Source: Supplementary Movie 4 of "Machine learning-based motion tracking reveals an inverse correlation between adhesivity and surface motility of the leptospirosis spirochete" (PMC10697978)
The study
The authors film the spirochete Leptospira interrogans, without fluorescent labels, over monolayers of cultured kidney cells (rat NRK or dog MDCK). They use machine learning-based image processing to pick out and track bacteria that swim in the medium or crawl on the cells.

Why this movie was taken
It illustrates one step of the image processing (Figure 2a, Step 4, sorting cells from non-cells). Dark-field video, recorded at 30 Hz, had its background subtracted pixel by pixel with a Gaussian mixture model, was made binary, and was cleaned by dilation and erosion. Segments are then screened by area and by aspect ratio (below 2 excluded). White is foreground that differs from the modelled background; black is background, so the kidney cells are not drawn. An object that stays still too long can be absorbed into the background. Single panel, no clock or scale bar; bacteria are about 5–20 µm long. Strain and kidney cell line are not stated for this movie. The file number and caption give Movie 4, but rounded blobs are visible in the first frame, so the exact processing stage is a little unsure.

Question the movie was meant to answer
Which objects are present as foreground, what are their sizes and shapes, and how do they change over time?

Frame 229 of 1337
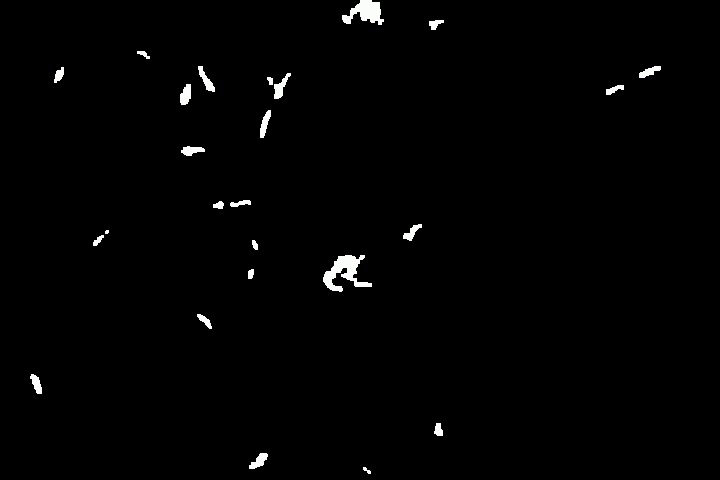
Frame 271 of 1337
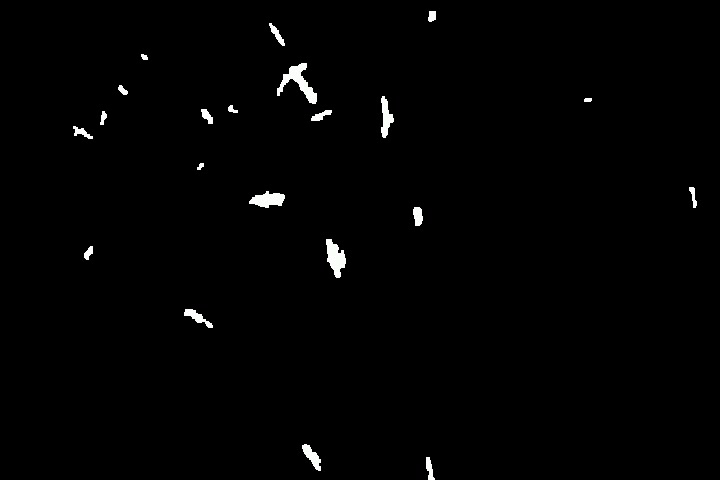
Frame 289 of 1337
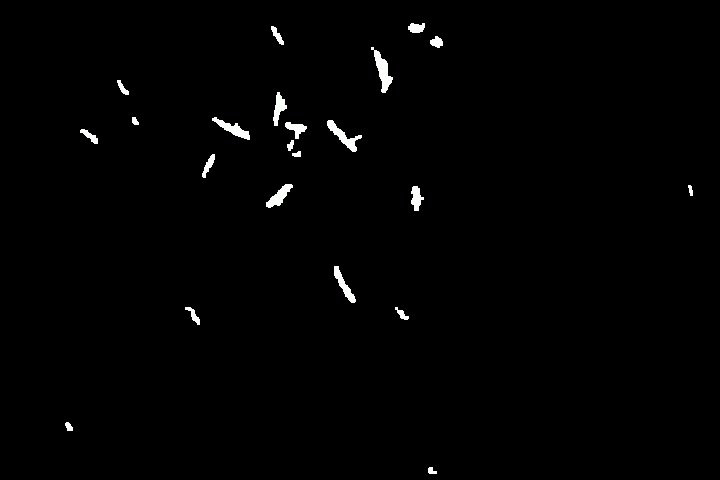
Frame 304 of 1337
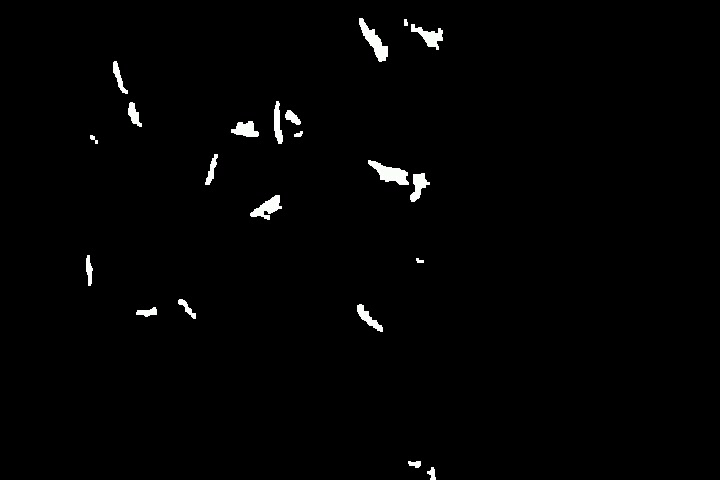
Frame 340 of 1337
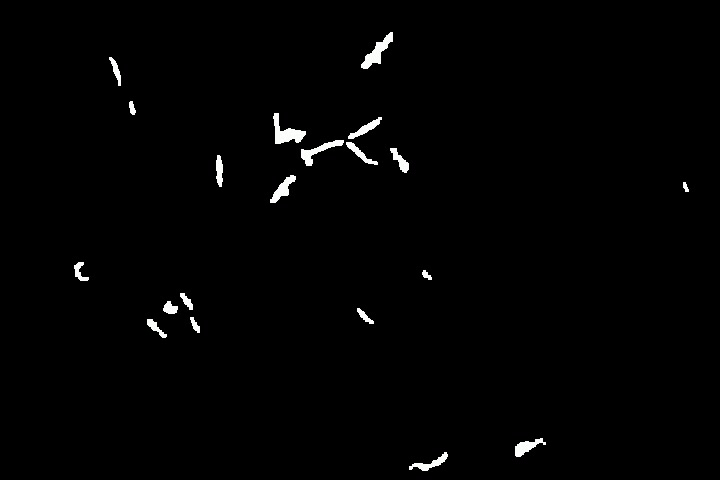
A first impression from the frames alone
Resting leptospires step by about one body length, so the old and new positions abut end to end at one point. At frame 239 two collinear rods lie almost end to end near the top. At frames 323–351 another collinear pair abuts at the vertex of the Y. The earlier comparison with the unprocessed recording showed that one rod of each pair is the bacterium after its shift and the other is the place it has just left. So each cell slid by about its own length, and its trailing end stopped near where its leading end had been. A guess: the body slides through a single fixed adhesive site that is gripped first by one end and then by the other, rather than moving an arbitrary distance. Periplasmic flagella near both ends and outer-membrane adhesins make end-to-end handover plausible. Caution: shorter shifts would overlap and not be drawn as two rods, and one later shift was only a little over half a length.

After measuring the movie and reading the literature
Two spirochetes shuttle end to end about one spot
In one film, 2 of 2 closely followed leptospires that look stationary on kidney cells stayed over one spot, sliding lengthwise back and forth by up to about one body length and resting mostly with one end at that spot.

What cannot be claimed comes first. There is one recording, no replicate, no view of the contact and no simulated null. A strict one-body-length step failed: 5 of 7 larger dwell-to-dwell steps in cell A and 2 of 4 in cell B are near one length.

What is seen: in 2 of 2 cells followed, a leptospire that seems to rest on the kidney layer slides back and forth over one spot. The collinear rods noticed by the first reader are present in the masks. The raw film shows one bacterium at each site, the other rod being its afterimage; the slide itself is real. B moved about 44 px with a body of 45 px.

Each cell stayed over its spot: within 5 px in 358 of 359 (A) and 290 of 290 (B) windows with an accepted rod, although rods were accepted only nearby and 85 and 154 windows had none. Linking without a seed found the same spots in three clean track pieces. This measure alone is weak, because any straight cell whose centre moves up to one length keeps some point covered, and about 4 of 40 other track pieces also scored 0.95 or more.

Stronger are two features. A pole lies at the spot in 12 of 14 dwells for A (one of the two others is a crossing cell) and 8 of 12 for B, with about 7 and 5 switches from pole to pole. And A points several ways from its spot, while B bends into a hook with its anchored end still. A groove does not readily allow that, but host cell edges are too faint to exclude confinement. Intermediate rests in B and a half-length excursion in A (frames 391-403) show that the poles are preferred, not obligatory, stops.

The inferred cause is one long-lived bond past which the body slides; that the bond moves in the fluid outer membrane is untested. The nearest paper opened is on Borrelia shuttling end to end on a platelet, with stops at each end and this same explanation (PMC2237901). Beads moving along Leptospira are the reverse case (Charon 1981, cited), and reversing leptospires on kidney cells were reported without an anchor in the passages read (PMC7419657). What remains new is this geometry in two L. interrogans cells on kidney cells.

The source paper plots centroids, speed and MSD and models many springs; its text has no match for tether, pole or reversal. Its tracker can span afterimage and cell. The next test is to count persistent contact points in other strains and adhesin mutants.

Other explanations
(1) Afterimage only, about 2%: explains the second rod, not the slides in the raw film. (2) Ordinary reversing crawl with many short-lived bonds that happens to stay local, about 10%: does not predict poles at one point in 12 of 14 and 8 of 12 dwells; but no simulated null was run. (3) Confinement in a groove, under or inside a kidney cell, about 10%: reviewer 3 raised such paths; against it, range is about 2L in both cells and A points several ways from one point. Host cell edges cannot be seen well enough to exclude it. (4) Separate patches gripping each pole, about 3%: would need to coincide within a few px. A bright granule lies about 9 px from A's point, so the anchor could be a particle rather than a membrane receptor.

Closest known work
Nearest opened: PMC2237901, Malawista and Chevance 2008. Borrelia burgdorferi tethered to a platelet made 28 measured end-to-end crossings, stopping short at each end and pausing; explained by ligand-receptor complexes sliding on the outer sheath. Same: end-to-end shuttle and end-stops. Differs: genus, platelet instead of kidney monolayer, much shorter pauses (1.7 s). It cites Charon 1981 (not opened): beads move along L. interrogans, the reverse geometry; PMC8837006 (passages) says the same and, from Tahara 2018, that crawling uses mobile outer-membrane components. PMC7419657 (passages): leptospires on kidney cells with frequent reversals and limited migration; no anchor or body-length limit in those passages. PMC7434897: abstract only. Left as new: the geometry of the limited movement, in 2 L. interrogans cells on kidney cells.

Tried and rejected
Strict one-length step: rejected (2 of 4 B steps and 5 of 7 A steps near one length). Fitting A's ends along a fixed path failed because A pivots off it and granules lie on it; replaced by 2D distances. Count of tethered cells in the field: not possible, as linking jumps between cells. In the printed part of that list, about 45 track pieces moved at least 0.9 L; 5 belong wholly or partly to A or B; about 4 of the other 40 also had shared-point occupancy of 0.95 or more, and most others 0.3-0.9. So high occupancy is not unique to A and B, and is expected for any cell moving about one length. A third cell near (135,100) stays near one point (0.94-1.0) but was not resolved enough to count. A correction to my first draft: A's move near 283-301 is a full traverse, not half a length.

